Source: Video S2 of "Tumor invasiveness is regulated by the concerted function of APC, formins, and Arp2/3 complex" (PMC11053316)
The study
The authors grow 3D spheroids from human colorectal cancer cells, embed them in collagen as a model of a solid tumour in its surroundings, and use mutants and drugs to test what different actin nucleators (APC, formins, Arp2/3 complex) do in the behaviour of the spheroids.

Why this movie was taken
It compares spheroids of LS174T cells stably expressing full-length wild-type APC (left, labelled APC-WT) or APC-m4, a mutant impaired in actin nucleation (right). Both lines also keep their own endogenous APC. About 500 cells per well were left for 24 h to form a spheroid, then type I collagen was added on top. The images are greyscale and appear to be transmitted light; no fluorescent marker is mentioned. Frames were taken every hour for 4 h, starting at 0 h and again at 24 h after embedding, so there is a long gap in the middle; the printed clock (apparently hours:minutes) runs from 00:00 to 28:00. Scale bar 100 µm.

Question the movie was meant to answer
How do the spheroids and their edges behave over time in collagen, and does this differ between APC-WT and APC-m4?

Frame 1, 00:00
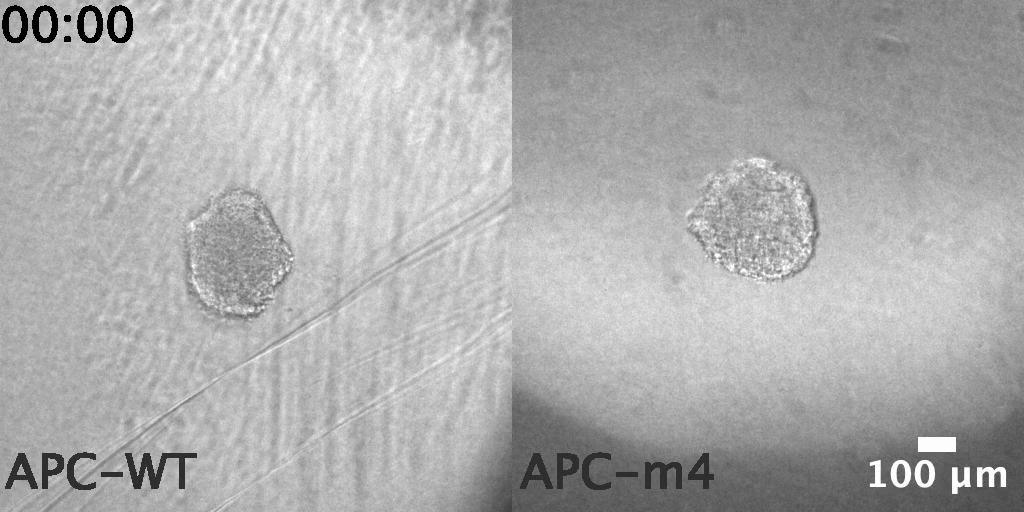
Two small tumours made of human LS174T colorectal cancer cells sit in freshly added type I collagen, each held together by cell-cell adhesion and cortical actomyosin tension. In other work, APC nucleates actin filaments through its C-terminal basic domain, often cooperating with formins, while Arp2/3 complex builds branched networks. APC also promotes β-catenin destruction, but LS174T cells are known to carry stabilised β-catenin and intact APC, which makes them useful for examining APC's cytoskeletal role. Because endogenous APC remains, any APC-m4 effect would have to act over it, probably by APC-m4 pairing with or competing against the normal protein. The experiment asks whether impaired nucleation changes how cells cohere, protrude or leave the spheroid edge.

At time zero both populations have already aggregated into single, compact masses roughly 300 µm across, and no cells have clearly entered the matrix. The APC-WT spheroid is somewhat elongated, with a bumpy rim; the APC-m4 spheroid is rounder apart from one blunt corner, and the close-up shows a mostly continuous margin with only tiny bumps. These differences probably reflect how each aggregate assembled and cannot yet be assigned to genotype. Transmitted light shows outlines and texture, not actin or APC.

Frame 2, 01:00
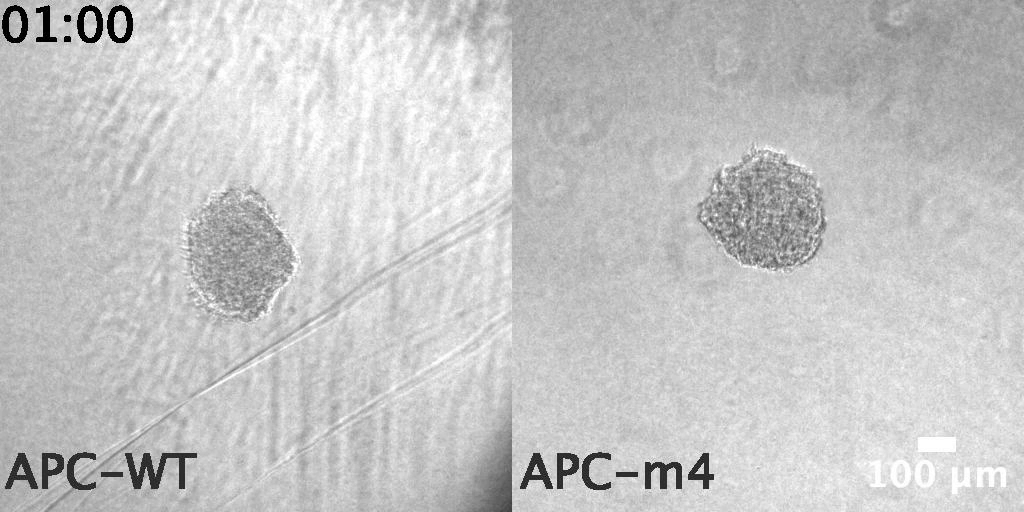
The surface cells of the APC-WT tumour have already begun engaging the collagen within the first hour. A row of fine, closely spaced, roughly radial spikes, up to about 25 µm long, now lines the left flank, where no spikes were resolved at the start. They would fit thin actin-based protrusions, or collagen fibres drawn taut by cells gripping them through integrins; transmitted light cannot separate these. The rim has also changed focus since the start, so some spikes may have been hidden before.

The APC-m4 cells are not inactive either: a small tuft at the crown carries two thin spikes of about 20-25 µm, while most of the margin stays smooth. Both lines can therefore make or hold such structures early, and the visible difference is in how much of the edge takes part.

The whole m4 spheroid has moved by about 30 µm without spreading, while its illumination also changed, so a field shift or gel settling is likelier than migration. Cell-cell adhesions still hold each population in one compact mass, and one hour is too short to claim a genotype difference.

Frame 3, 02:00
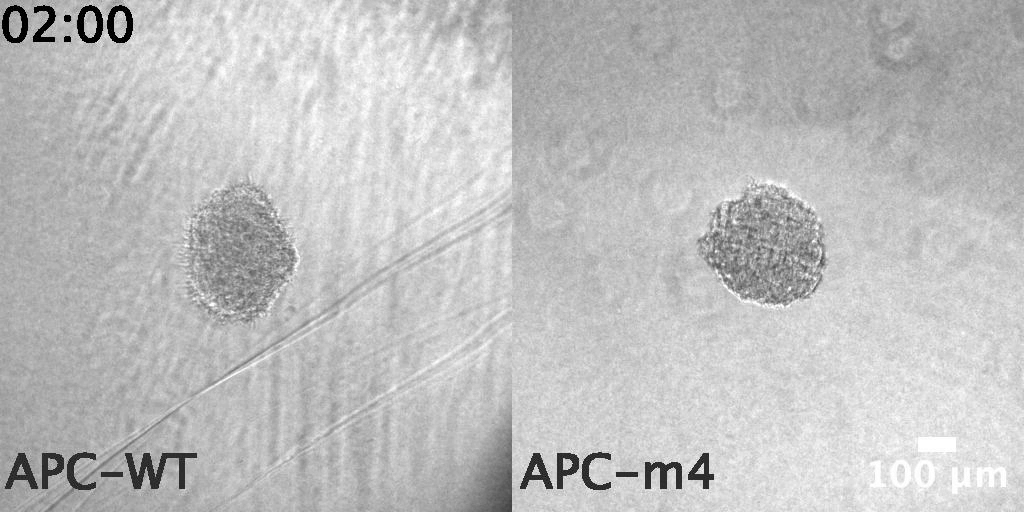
The APC-WT tumour's surface cells are extending their engagement with the collagen along the rim. The spikes on the left flank have lengthened slightly, to about 30 µm, and a finer fringe now also stands on the upper shoulder and crown. Persistence and spread over a second hour would fit continuing actin assembly or growing tension on collagen fibres; a focus change could sharpen the fringe but would not easily restrict it to part of the rim.

The APC-m4 tumour keeps its blunt corner and a mostly smooth margin. The small tuft at its crown persists, with thin spikes about as long as an hour ago, but few others have joined it. If the contrast lasts, it would fit fewer cells protruding when APC-dependent nucleation is impaired, but one spheroid per line at two hours is only a hint.

Both masses remain cohesive, with little change in size and no cell clearly detached. The m4 spheroid's displacement of about 90 µm is shared by out-of-focus features around it, so it is a field shift, not migration.

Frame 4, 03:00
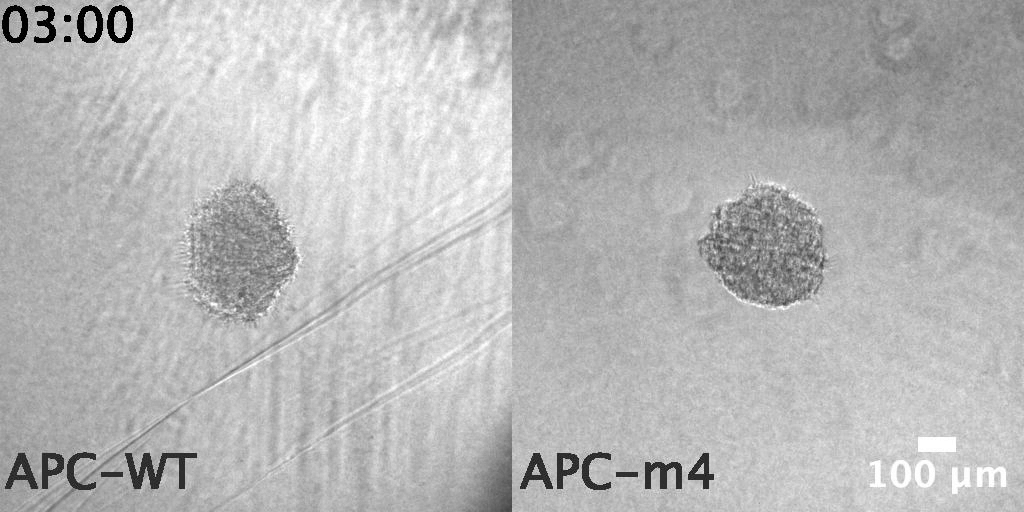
The APC-WT tumour's surface cells keep up their engagement with the collagen: the fringe of fine radial spikes persists along the left flank, crown and base, still about 30-35 µm at its longest, with short spikes also on the flank near the pointed corner. About half of the rim now bears them. Persistence with little change in the field makes a passing focus shift a less likely explanation. It still does not tell actin-based protrusions from collagen fibres under tension.

The APC-m4 cells have increased their activity. The crown tuft keeps its thin spikes, now about 25-30 µm long, and a new group of faint spikes, roughly as long, stands on the right flank; most of the remaining margin stays smooth. This would fit endogenous APC, formins or Arp2/3 complex still supporting protrusion at scattered sites, so any m4 effect looks like a matter of extent or delay more than of spike length.

Neither tumour has visibly grown or shed cells, so adhesion between cells still dominates and the activity is confined to the rim.

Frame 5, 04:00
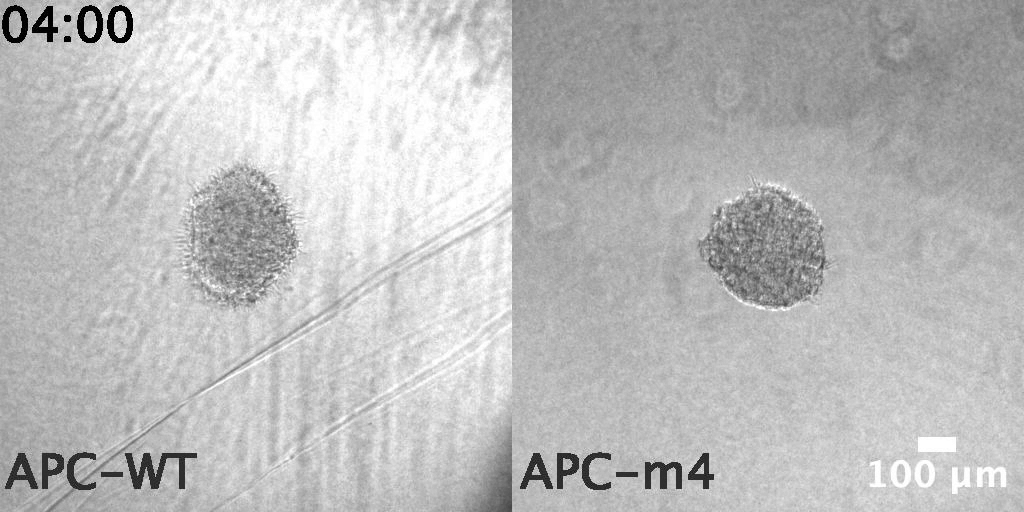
The APC-WT tumour's surface cells have extended their engagement with the collagen to most of the rim. The flank near the pointed corner, which had only short spikes an hour ago, now bears distinct, roughly radial ones about 30-35 µm long, while the left flank's longest reach about 40 µm. Growth of formin- or APC-supported actin protrusions would fit, as would collagen fibres being pulled taut, and a focus change may add to their sharpness.

The pointed corner has softened and the mass has moved about 45 µm as a unit, while the large streaks in the background stayed put. The whole spheroid has probably shifted or tilted within soft gel; directed collective migration is possible, but one step cannot show it.

The APC-m4 cells are protruding farther too: the crown spikes have lengthened to about 30-40 µm and the right-flank ones to about 30 µm, almost as long as those of APC-WT, but the base and much of the blunt-cornered side remain smooth. The contrast is therefore in how many surface sites engage the matrix, and neither tumour has clearly released cells.

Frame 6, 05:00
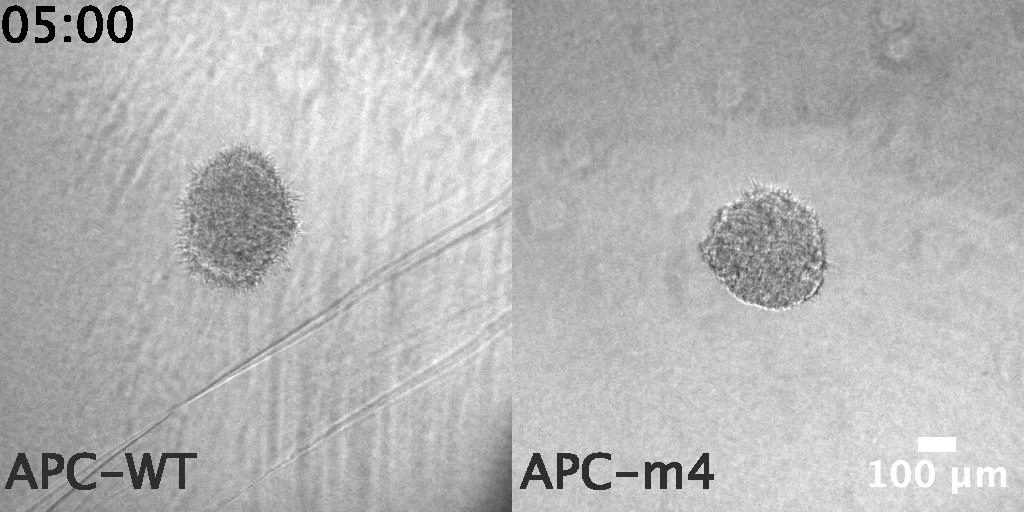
The APC-WT surface cells now maintain thin spikes around nearly the whole rim. The fringe at the base is denser, while the longest spikes, on the left flank and near the flank corner, remain about 35-40 µm. More of the surface has joined in without individual spikes clearly lengthening this hour. Continued actin assembly would fit, as would tension on collagen fibres.

The mass moved another 45 µm or so past stationary background streaks, with little change in size. That is fast for collective epithelial migration, and the fringe is not swept back or built up on one side. The tumour and the collagen around it were therefore probably carried together, perhaps by gel settling or relaxing, so passive movement now looks likelier than directed migration.

The APC-m4 cells add modestly to their protrusions: the crown tuft, whose longest pair still measures about 35 µm, has spread into a short fringe along the crown, and a spike persists on the right flank. Base and lower left remain smooth, so their engagement is patchier though not clearly shorter. Both tumours remain cohesive, with no cell clearly released.

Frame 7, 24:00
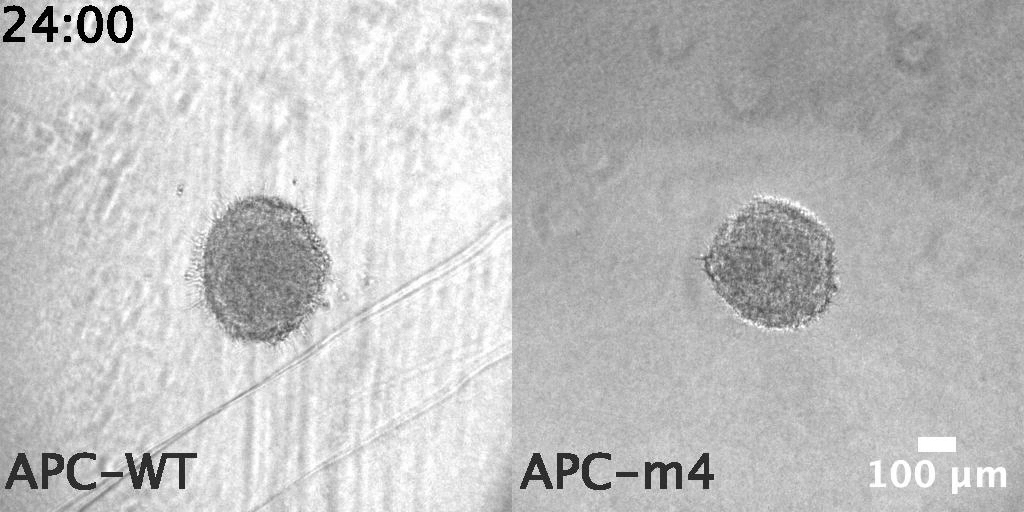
The APC-WT tumour has lengthened some of its attachments to the collagen over the unfilmed 19 hours while remaining one cohesive mass. On the left flank, parallel spikes now reach about 50 µm, modestly longer than before, and a small dark body sits at the outer end of the longest. It could be matrix debris, a shed fragment or part of a protruding cell. A few other small bodies lie just outside the mass, two or three near its right flank; they could be shed living cells, dying cells or debris, so they do not establish invasion.

The APC-m4 tumour still engages the matrix: a spike of about 35 µm stands at the blunt corner and fine ones at the lower right flank. A bright halo now covers much of its crown, so the loss of the clear spikes there cannot be read as retraction.

The APC-WT mass is about 15-20% wider and smoothly oval; APC-m4 is only about 5% wider. Growth, flattening or a different focal plane could contribute. The field itself shifted during the gap, and relative to it the APC-WT mass ended up displaced in a different direction from its early drift, which argues against steady directed migration.

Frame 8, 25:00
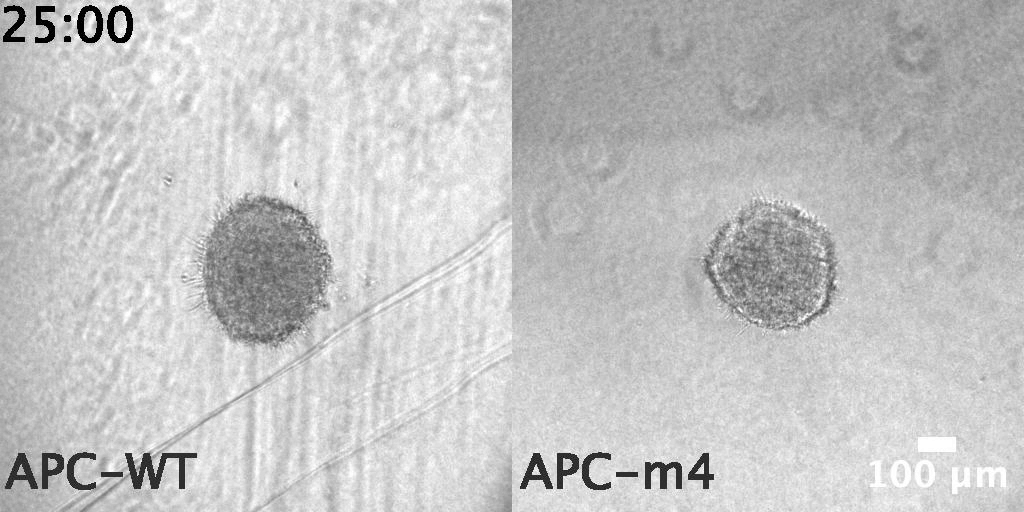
The APC-m4 tumour's surface cells show more protrusive structures than were visible an hour ago. Fine, separate spikes of about 20-35 µm now stand along the crown, with others at the lower left and lower right; the longest, at the lower left, reaches about 50 µm, and the spike at the blunt corner persists. The whole rim and the background changed contrast together and the crown's halo faded, so a focus shift probably revealed many of these rather than an hour of new actin assembly. Endogenous APC, formins or Arp2/3 complex may sustain this fringe, or cell tension may align the collagen.

The APC-WT cells maintain their parallel spikes on the left flank, at about 50-55 µm, so a few m4 spikes now match them in length; what remains distinctive is the bundle of long ones grouped on one flank. The small body at their outer end has moved roughly 10 µm farther out with them. Another body, beyond that tumour's upper left, moved roughly 40 µm farther away, while those by the right flank barely moved. It could be a motile cell or drifting debris. Both masses keep their size and cohesion, with no cell seen leaving.

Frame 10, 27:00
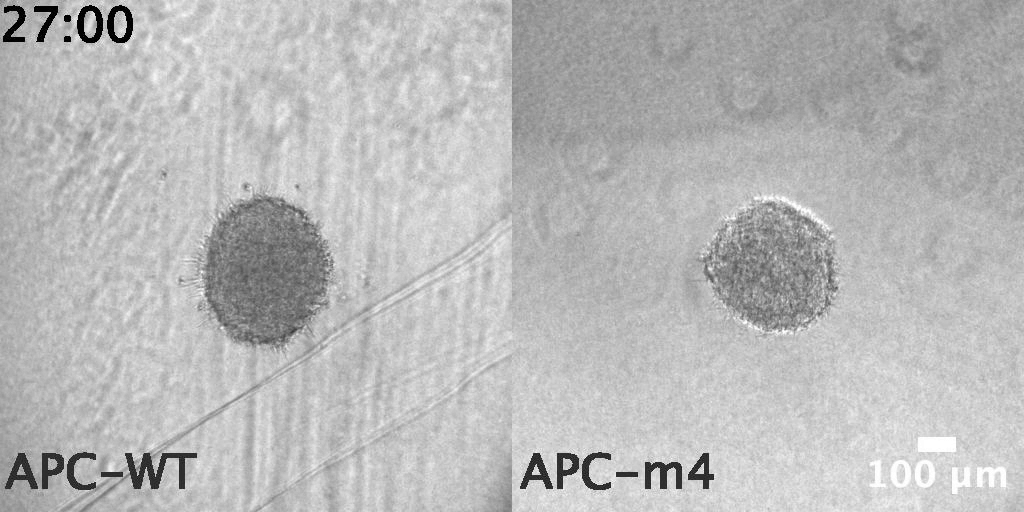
The APC-WT tumour's surface cells have pushed or pulled their longest structures farther into the collagen. On the left flank one spike reached about 70-75 µm by 26:00 and still measures about 60-65 µm, against 50-55 µm two hours ago. The small body at the end of the neighbouring spikes has moved about 15 µm farther out while the rim stayed put. Outward movement with lengthening fits a growing protrusion better than a fibre being reeled in, but a body crawling or sliding along a fibre would look similar. Shorter spikes persist around the rest of the rim; one on the lower right flank and one at the base reach about 30-50 µm, varying from hour to hour, partly with focus.

One small rounded body lies just beyond the APC-WT crown from 26:00, where none was visible at 25:00. It may be a cell released from the rim, but its exit was not seen, and debris drifting into focus would look similar. The body at upper left moved only about 15-20 µm more, so active migration remains unproven.

The APC-m4 tumour keeps its size and shape. A short, fine fringe surrounds most of its rim at 26:00, and a thin spike of about 45 µm stands near the blunt corner at 27:00. A bright halo again hides much of its crown, so that part cannot be compared. Both tumours remain cohesive, without streams of invading cells.

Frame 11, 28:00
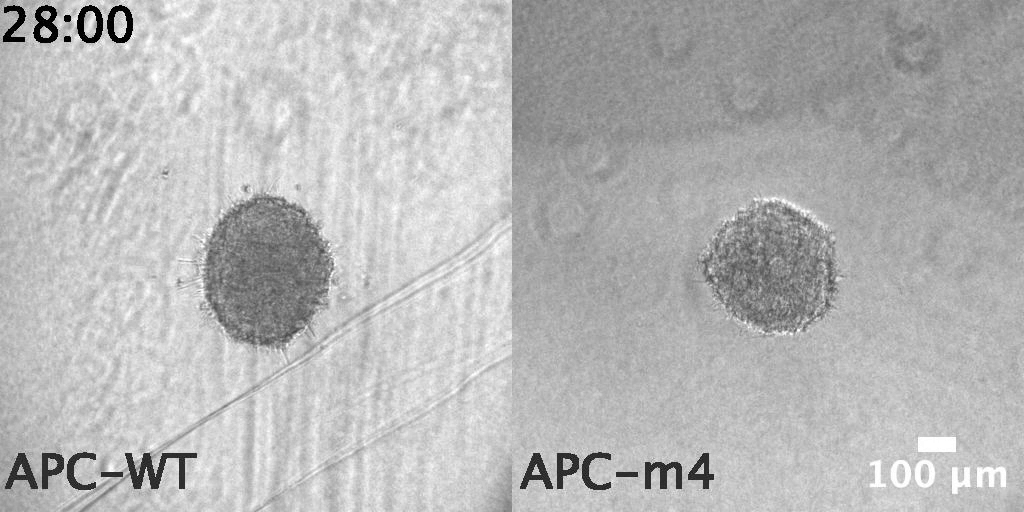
The APC-WT tumour's surface cells keep a few long structures standing out from a shorter fringe in the collagen. The left-flank spikes are the longest, at about 75 µm, with the small body still at the end of one group; the spike at the base has lengthened from about 30 to 45 µm, while the one on the lower right flank holds at about 40 µm. The same spikes can be followed over two hours or more, so they are stable structures whose visible length fluctuates, through partial growth and retraction, changing tension or focus. The short fringe has not thinned out, so there is no sign that many spikes have merged into a few.

The APC-m4 cells keep a short, fine fringe around most of the rim that can be read, with single spikes of about 30-35 µm at the blunt corner. The crown's halo is as bright as before and still hides spikes there. Nothing seen on this tumour matches the longest APC-WT spikes. This would fit APC-dependent actin nucleation supporting protrusion length, while endogenous APC and other nucleators sustain the rest; one spheroid per line cannot prove it.

The small bodies around the APC-WT tumour barely moved, which weakens the case for escaping, migrating cells. After 28 hours both tumours remain cohesive, with activity limited to their edges.

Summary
Each spheroid is a cohesive mass of LS174T cells whose adhesions and cortical tension hold it together while its surface cells meet collagen. At 00:00 neither rim showed spikes. By 01:00 the APC-WT left flank carried a row of fine radial spikes about 25 µm long, and the APC-m4 crown a tuft with two spikes nearly as long. The APC-WT fringe covered about half of the rim by 03:00 and nearly all of it by 05:00; APC-m4 spikes stayed at the crown and right flank, with a smooth base. Over these hours the longest spikes grew to about 40 µm in APC-WT and 30-40 µm in APC-m4. After the unfilmed gap, the APC-WT left flank carried spikes of about 50 µm at 24:00 and up to about 75 µm at 26:00 and 28:00. APC-m4 spikes reached about 45-50 µm at most, and a short fringe surrounded most of its readable rim from 26:00. Actin-based protrusions would fit, as would collagen fibres pulled taut; transmitted light cannot separate them. The APC-WT mass enlarged more than APC-m4, mostly during the gap. No cell was seen leaving, and whole-spheroid shifts were probably mostly passive.

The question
The movie answers it partly. Both spheroids stay compact and develop spiky edges, starting within the first hour. In the first five hours APC-WT engages far more of its rim, while individual spikes are of similar length in the two lines. In the last hours the difference in coverage is no longer clear, partly because focus and a halo hide parts of the m4 rim, but the longest spikes are on APC-WT. This fits APC-mediated actin nucleation promoting edge protrusion, with endogenous APC and other nucleators probably sustaining the rest. The movie does not show clear invasion in either line. One spheroid per line, differing focus and starting shape, the 19-hour gap and no actin or collagen label prevent a firm claim about genotype or mechanism.

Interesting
1. The APC-WT spheroid loses its pointed corner and becomes a smooth oval, while APC-m4 keeps part of its blunt corner. APC-m4 cells may rearrange or generate surface tension less well. Low confidence, because tilt could hide a corner. Test with 3D imaging of many spheroids, fusion assays and myosin inhibition.

2. From 24:00 to 28:00 the longest APC-WT spikes lengthen on one flank, and a small body at the end of one group moves about 25 µm outward, mostly by 26:00, while the rim stays still. This fits protrusions growing outward better than fibres being reeled in. In other cancer spheroids, cells extend protrusions of about 30-100 µm that need actin and microtubules [PMC10605924]. High confidence in the lengthening, low in the cause. Test with LifeAct, collagen reflection imaging, frequent z-stacks and formin or Arp2/3 inhibitors.

3. Between 00:00 and 28:00 the APC-WT outline widens by about 15-20% and its area grows by about a third; APC-m4 widens by about 5% or less and its area grows by roughly 5-20%, depending on how the rim is drawn. Most of the change falls in the unfilmed gap. This could mean faster growth, flattening or looser packing, and the small bodies near APC-WT could be shed cells. Low confidence, because focus changed too. Test with volume measurements, EdU and death markers, and nuclear tracking.

